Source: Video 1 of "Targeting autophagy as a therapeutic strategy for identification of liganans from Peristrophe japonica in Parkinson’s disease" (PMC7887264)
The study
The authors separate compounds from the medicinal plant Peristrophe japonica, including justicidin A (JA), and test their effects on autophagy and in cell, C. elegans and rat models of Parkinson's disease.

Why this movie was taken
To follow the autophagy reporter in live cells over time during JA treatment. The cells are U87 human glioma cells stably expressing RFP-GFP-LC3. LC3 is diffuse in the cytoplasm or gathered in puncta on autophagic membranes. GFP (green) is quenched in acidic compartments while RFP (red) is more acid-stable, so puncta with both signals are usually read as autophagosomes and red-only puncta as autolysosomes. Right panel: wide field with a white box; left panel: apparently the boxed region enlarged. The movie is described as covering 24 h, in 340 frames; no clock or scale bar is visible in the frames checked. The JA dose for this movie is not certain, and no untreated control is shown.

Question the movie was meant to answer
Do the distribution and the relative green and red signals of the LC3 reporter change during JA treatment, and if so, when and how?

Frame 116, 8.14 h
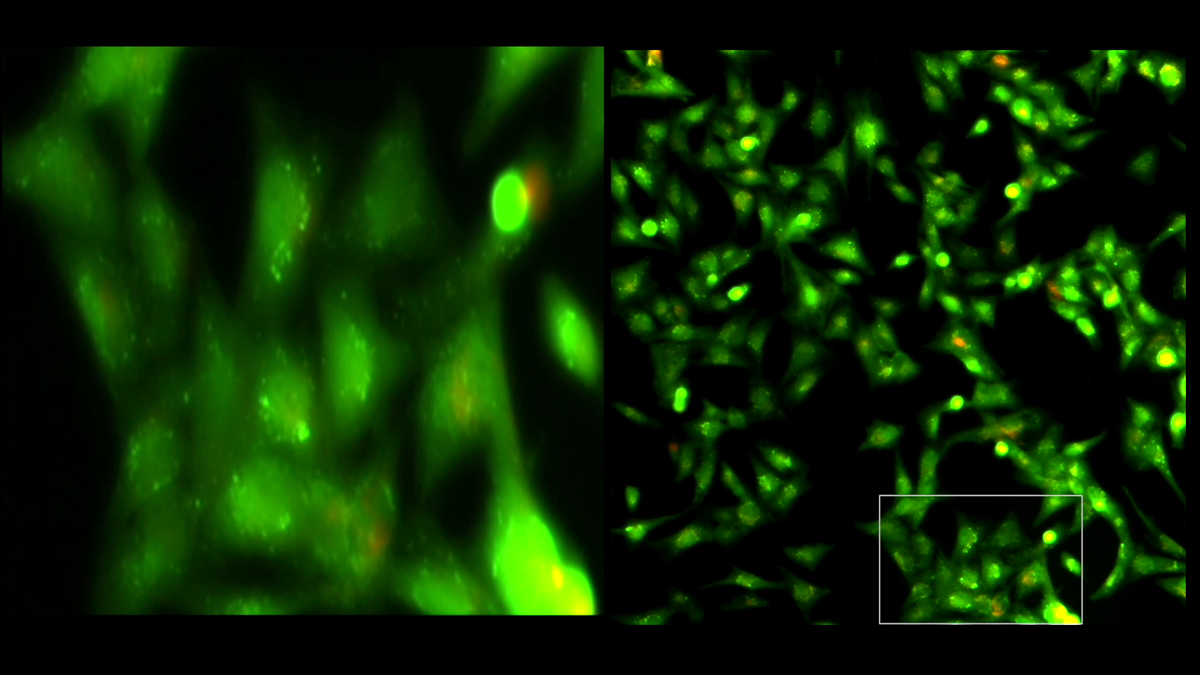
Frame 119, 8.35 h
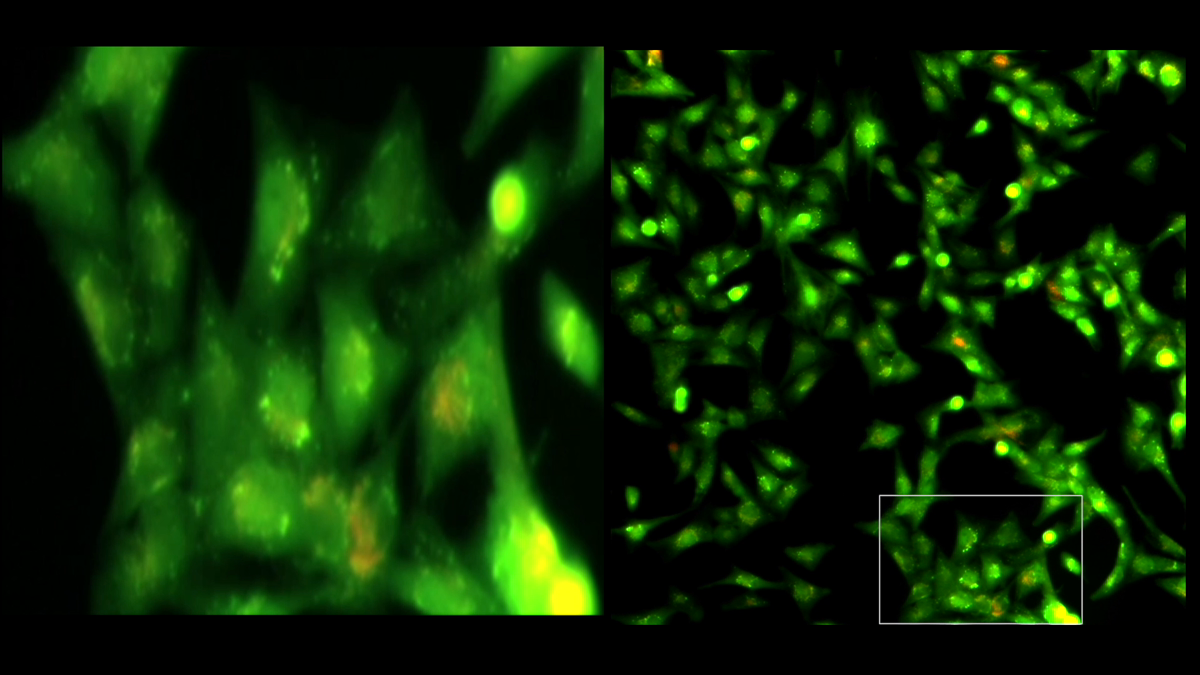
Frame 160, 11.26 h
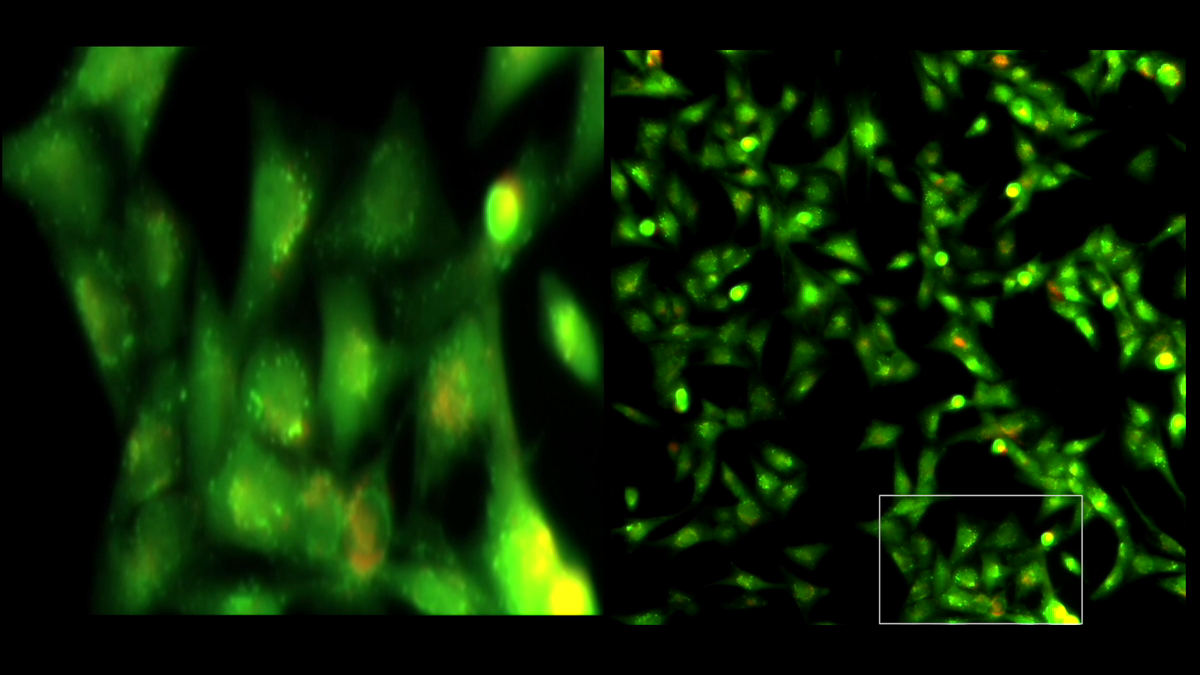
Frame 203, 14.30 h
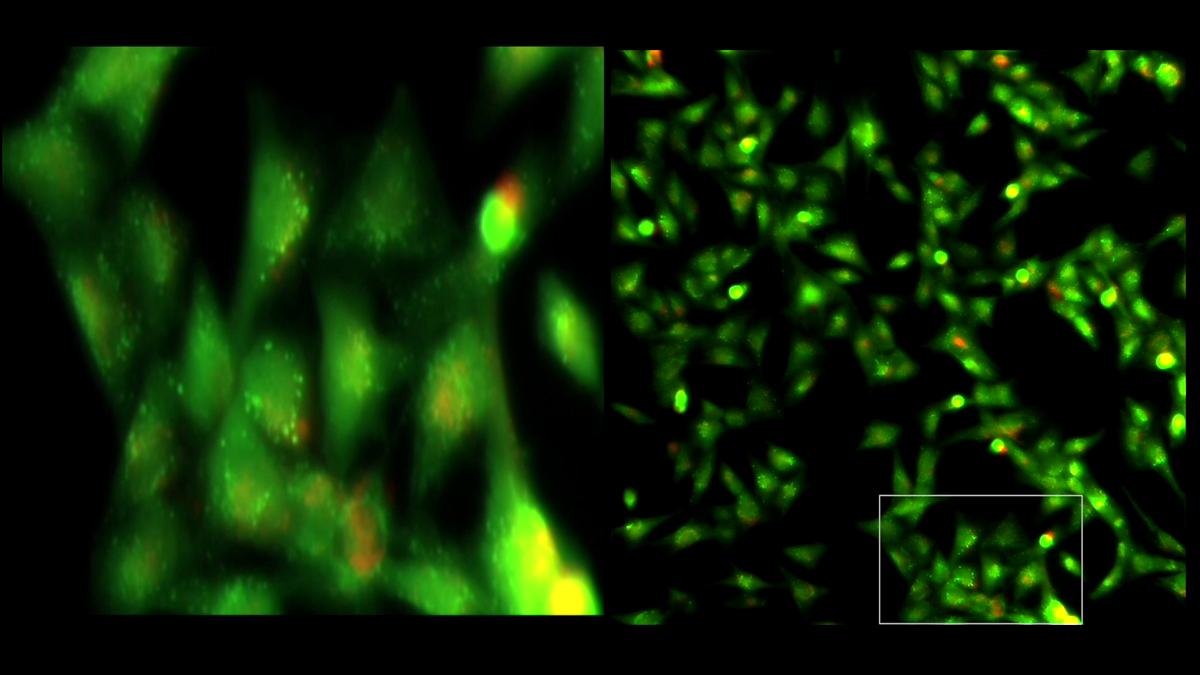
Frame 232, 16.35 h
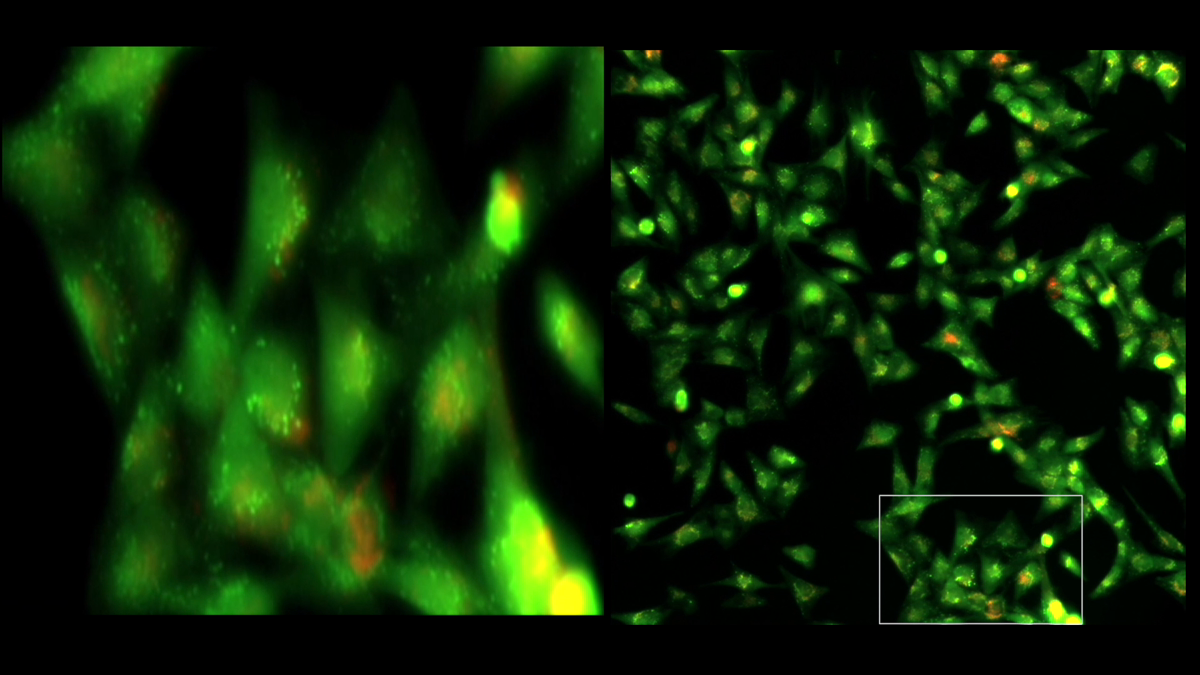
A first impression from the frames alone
RFP exists as only three images, renewed on two slightly different clocks in the two panels. Seen: RFP stays fixed under moving cells. It is renewed near frames 114 and 227 (8.00 and 16.00 h) in the wide field, but near frames 117 and 233 (8.21 and 16.42 h) in the enlargement. The spacing is about 113 frames in one panel and 116 in the other, so the lag doubles from 3 to 6 frames. Inference: three RFP images, perhaps one per acquisition block, were stretched over each GFP series, and the panels were assembled on different time bases. Most late red-only bodies would then be old positions of moved cells, not autolysosomes. The GFP-RFP comparison rests on three time points, and focus or contrast changes coincide with the renewals.

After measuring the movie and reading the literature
Movie's red channel is three still images
In this 24-hour autophagy movie only the green channel really moves: the red channel is three still pictures renewed about every 8 hours, so most of the large 'red-only' bodies are places where green has left a frozen red image, and the two panels are out of step in time.

Not tested first: raw files are missing, so why red is frozen cannot be decided; small puncta were not measured; and red bodies of the last block are followed by no new red image.

The tandem LC3 reporter tells autophagosomes from autolysosomes only if green and red are seen at the same time. Here they are not. Red changes abruptly at frames 117 and 233 in the enlargement and 114 and 227 in the wide field, as the first reader said. In between, displayed red seems to move slightly, but that is green leaking into red. With the leak removed, red is still in all six panel-blocks (shift 0.1-0.2 units against 0.3-1.7 for green), while the same measure detects 0.3-2.3 units between successive red images. The wide-field test is weak in blocks 2-3, where few cells move.

What are the red-only bodies? I counted every large red-dominant body at the six block ends: 93 body-events. In 62, green left while red stayed; 14 were already red at block start; 1 gained red; 16 were unclassified. Of 38 that meet a renewal, 34 are no longer red there afterwards and 4 are. One round cell walks 7 pixels off its red image, is re-matched to 0.2 pixel at renewal, and ends 12.7 pixels away; the bright cell in the enlargement behaves alike; a third cell was too noisy. So most such bodies are old positions, with a red minority that may be real. Red-dominant area did not fully reset at two of four renewals, so a real slow rise sampled three times is not excluded.

The panels are out of step, but not clearly by two steady clocks. Wide-field green events lead by 2-4, 5 and 10 frames in the three blocks, flat inside blocks 2 and 3. Flash frames occur only in the enlargement. I infer discarded frames. Green brightness also jumps at joins and decays afterwards, so ratios across joins are confounded.

The paper cites this movie and Supp. Fig. 6b for a time-dependent rise in RFP/GFP and describes images at twelve times, with no mention of frozen red. The thumbnails show the displaced red bodies; whether the chart used these frames is unknown. Its blots, Atg7-knockout and bafilomycin tests do not depend on this movie. The general principle, channel mismatch when objects move between exposures, is known. Verdict: a clear artefact of assembly, not biology.

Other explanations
1. Real red-only (acidic) structures. For: 14 of 93 already red at block start, 4 of 38 persist through renewal. Probably holds for a minority (about 15% of bodies, or simply RFP-rich cells). As the main cause: about 5%. Against: 34 of 38 vanish at renewal; only 1 of 93 gains red.
2. GFP quenched or lost in place, as in dying cells, over frozen red. For: would also give green loss over steady red; the bright cell ruptures late. Against: the red is gone from the place at renewal in 34 of 38; tracked cell B's green body is intact and elsewhere. About 15% as the main cause, mostly open for the last block.
3. Low-rate RFP by design (a version of the best explanation, about 65%) against stale red plane on export (about 30%). Methods passages read name no RFP interval. Untested.
4. Red only looks still because cells are still: under 1% in the enlargement.
5. Different frame rate per panel: about 20%. For: renewal spacing 116 against 113, and block 1 lag 2 then 4 with overlapping ranges. Against: flat lag in blocks 2-3 and a jump of about 5 between them.

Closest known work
PMC7887264 (opened, source): same data; does not report it.
PMC3984138 (opened with keyword find, only the abstract returned) is the nearest known: non-simultaneous two-channel imaging of moving objects gives association errors. Same: false channel separation from time mismatch. Differs: vesicles rather than hours-old images of whole cells.
PMC8732932 (passages read): RFP-GFP time-lapse where red puncta are followed moving.
PMC7996087 (guidelines): tried, not in the open collection.
Left as new: only the fact that this particular movie has three red images and unequal panels; the principle is known. No paper pointing it out was found.

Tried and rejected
Image registration of box to enlargement for time matching gave attractor-like matches, replaced by local intensity time courses with bootstrap. Raw red without leak correction shows moving outlines and would mislead. Full reset of red-dominant area at every renewal: rejected. Comparison with the published chart: inconclusive. Leak-corrected red creeps slightly within blocks (e.g. 8.63 to 9.16), attributed to imperfect leak removal. Cell C tracking is noisy and does not re-match cleanly at renewal. The body classes in a check rest on chosen thresholds (R>G, R>40, 25% change) and some 'gone' calls are borderline.

